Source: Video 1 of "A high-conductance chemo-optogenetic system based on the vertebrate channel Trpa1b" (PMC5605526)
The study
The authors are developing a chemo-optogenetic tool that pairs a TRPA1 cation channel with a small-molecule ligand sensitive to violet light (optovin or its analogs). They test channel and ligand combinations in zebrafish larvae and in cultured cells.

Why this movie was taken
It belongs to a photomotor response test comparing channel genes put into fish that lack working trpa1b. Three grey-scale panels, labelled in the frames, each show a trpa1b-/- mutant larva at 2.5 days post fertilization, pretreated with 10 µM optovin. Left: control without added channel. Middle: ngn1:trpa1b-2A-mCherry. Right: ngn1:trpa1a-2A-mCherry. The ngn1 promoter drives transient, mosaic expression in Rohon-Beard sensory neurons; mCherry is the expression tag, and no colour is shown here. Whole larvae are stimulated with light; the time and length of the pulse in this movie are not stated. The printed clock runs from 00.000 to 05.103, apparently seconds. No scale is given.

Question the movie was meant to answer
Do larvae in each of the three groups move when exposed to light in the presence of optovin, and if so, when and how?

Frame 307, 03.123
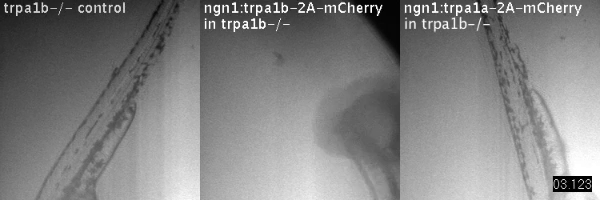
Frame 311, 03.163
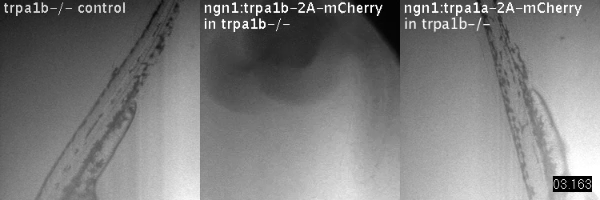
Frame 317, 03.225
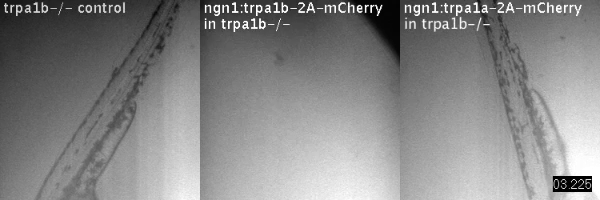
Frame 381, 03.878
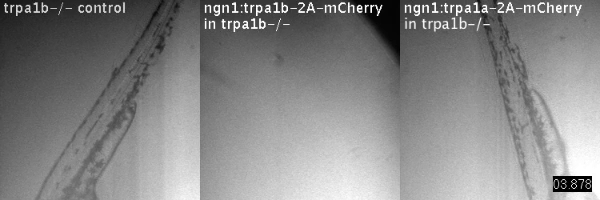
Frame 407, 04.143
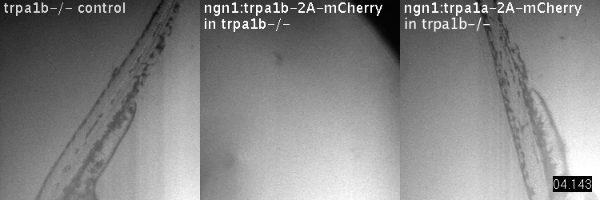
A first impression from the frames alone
Vigorous movement long outlasts a roughly 30 ms light pulse. The pulse is over by 0.224 s. The larva still re-enters with deep, fast-changing bends at 3.08-3.21 s, and probably passes again at 4.13-4.20 s. Tail-like shading continues to about 4.37 s. Either optovin-modified Trpa1b keeps Rohon-Beard cells firing after the light, or a short volley starts long-lasting hindbrain and spinal drive, or wall contacts restart swimming. The difference matters for the tool, because persistent channel current would limit its temporal precision. The late bends at 3.08-3.21 s are seen; their cause is inferred.

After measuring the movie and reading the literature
Larva keeps swimming seconds after brief light flash
After a flash of about 30 ms, one fish larva carrying the Trpa1b channel came back into view moving fast three times over about 4 seconds; the authors had already reported movement outlasting light and a slowly closing channel, and this movie cannot show which cause is at work.

The observation holds for one larva; its cause is untested. No movie here contains the blocker, calcium or touch comparison needed to separate the explanations.

In the only panel carrying the optovin-sensitive fish channel, the larva is motionless until a three-frame flash at 0.19-0.22 s. It first shifts about 40 ms after the flash begins and is deeply bent one frame later. It leaves the imaged part of the well by about 0.4 s and re-enters moving fast three times: 1.85-2.05, 3.08-3.23 and 4.13-4.41 s. Deep bends are resolved in one of the three, at 3.08-3.23 s; the others are fast, blurred shading. The control and trpa1a larvae, one each, do not move by the same measure. With one larva per well and a 30 ms pulse, the same animal was still moving fast some 4 s after the light ended.

The 1.85 s pass was missing from the finding. So was a quiet spell: at 3.77-4.01 s a tail tip is in view, drifting in and out without visible beating, and another fast pass begins 0.12 s after it leaves. After 4.4 s the animal drifts to rest. One pause and restart was therefore seen. The unseen intervals forbid calling the swimming continuous.

Slow channel closing is the leading explanation because the paper measured it independently: currents decay with a time constant of 11.4 s for optovin and 7.1 s for 4g6, and motion stops sooner with 4g6. A fast light-gated channel in the same neurons outlasted one second in only 3 of 104 trials, though in younger, head-embedded fish. Evidence against matters: at 4.2 s after the pulse, about 69% of an 11.4 s current should remain, yet the larva stops, and the published motion off latency is likewise far shorter than tau. The pause also argues against drive held above threshold throughout. A circuit that swims on by itself, or contact with the wall, remains open. Spontaneous movement is less likely: about 9% of mutant controls moved in such trials, although mutants with optovin do show spikes between pulses.

The general point is already in the source. Figs 1b and 3b plot motion outlasting light, and the text ties it to off rate. Missing there is a duration after 30 ms in this mosaic construct, since Fig 2b scores only whether fish moved. That is a small gap, seen in one partly visible larva, and Videos 2-5 cannot test it.

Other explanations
(1) Brief sensory volley, then self-sustained hindbrain/spinal swimming; 0.2. For: multi-second touch-evoked swimming is common at this age (established knowledge; no benchmark found in searches); movement ends long before the measured current would. Against: alone it does not predict restart after a pause. (2) Wall or water contact restarts bouts; 0.2, and may add to any other. For: small well, wall in the field, one restart after a quiet spell. Against: no contact is visible before a bout. (3) Spontaneous bouts; 0.06. For: trpa1b-/- larvae with optovin show motion spikes between pulses (Fig 1d, a check, four larvae per well), and about 9% of trpa1b-/- controls moved in the trial (Fig 2b, read by eye). Against: movement begins ~40 ms after pulse start and recurs; both other panels are still. (4) Stimulation by transmitted light; 0.03. Against: RG610 filter in that path, and no movement before the flash. (5) Another larva or video artefact; 0.01. Against: one larva per well, coherent body, one panel only.

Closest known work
Nearest, opened: PMC5605526 (the source): same channel and ligand, movement outlasting light, off latency and tau measured; differs in 1 s pulse, WT 3 dpf, groups of four. Left as new: only a ~4 s response with one pause after 30 ms, in one mosaic larva. PMC4904276 (opened in passages): channelrhodopsin in Rohon-Beard cells, 20 ms pulses, mostly one C-turn with one or two flips, >1 s in 3 of 104; differs in younger, head-embedded animals and a fast channel. PMC12459677 (opened in passages): TRPA1 photoswitch; calls optovin irreversible and TRPswitches reversible; no bout durations in passages read. PMC7729299 (opened in passages): heart-rate elevation after AITC is said not to be attributable to sustained sensory activity, and behavioural sensitisation lasts at least 30 min; different agonist and time scale. Search openings only, not opened: PMC6292811 (tadpole hindbrain build-up outlasts brief sensory firing) and PMC5499942 (mechanosensory input prolongs fast swimming in zebrafish).

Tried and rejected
Duplicated or spliced frames: only saturated flash frames repeat. Compression ripple every 24 frames: in all panels, far smaller than the passes. Pre-flash movement: none above noise. Videos 2-3 as a timing test: too slow. The 2013 optovin paper: not found in search; a guessed id was an unrelated paper. A touch-evoked duration benchmark at 2-3 dpf: two searches found none. Swim speed and tail-beat frequency in the passes were not measured because the larva is defocused and leaves quickly.

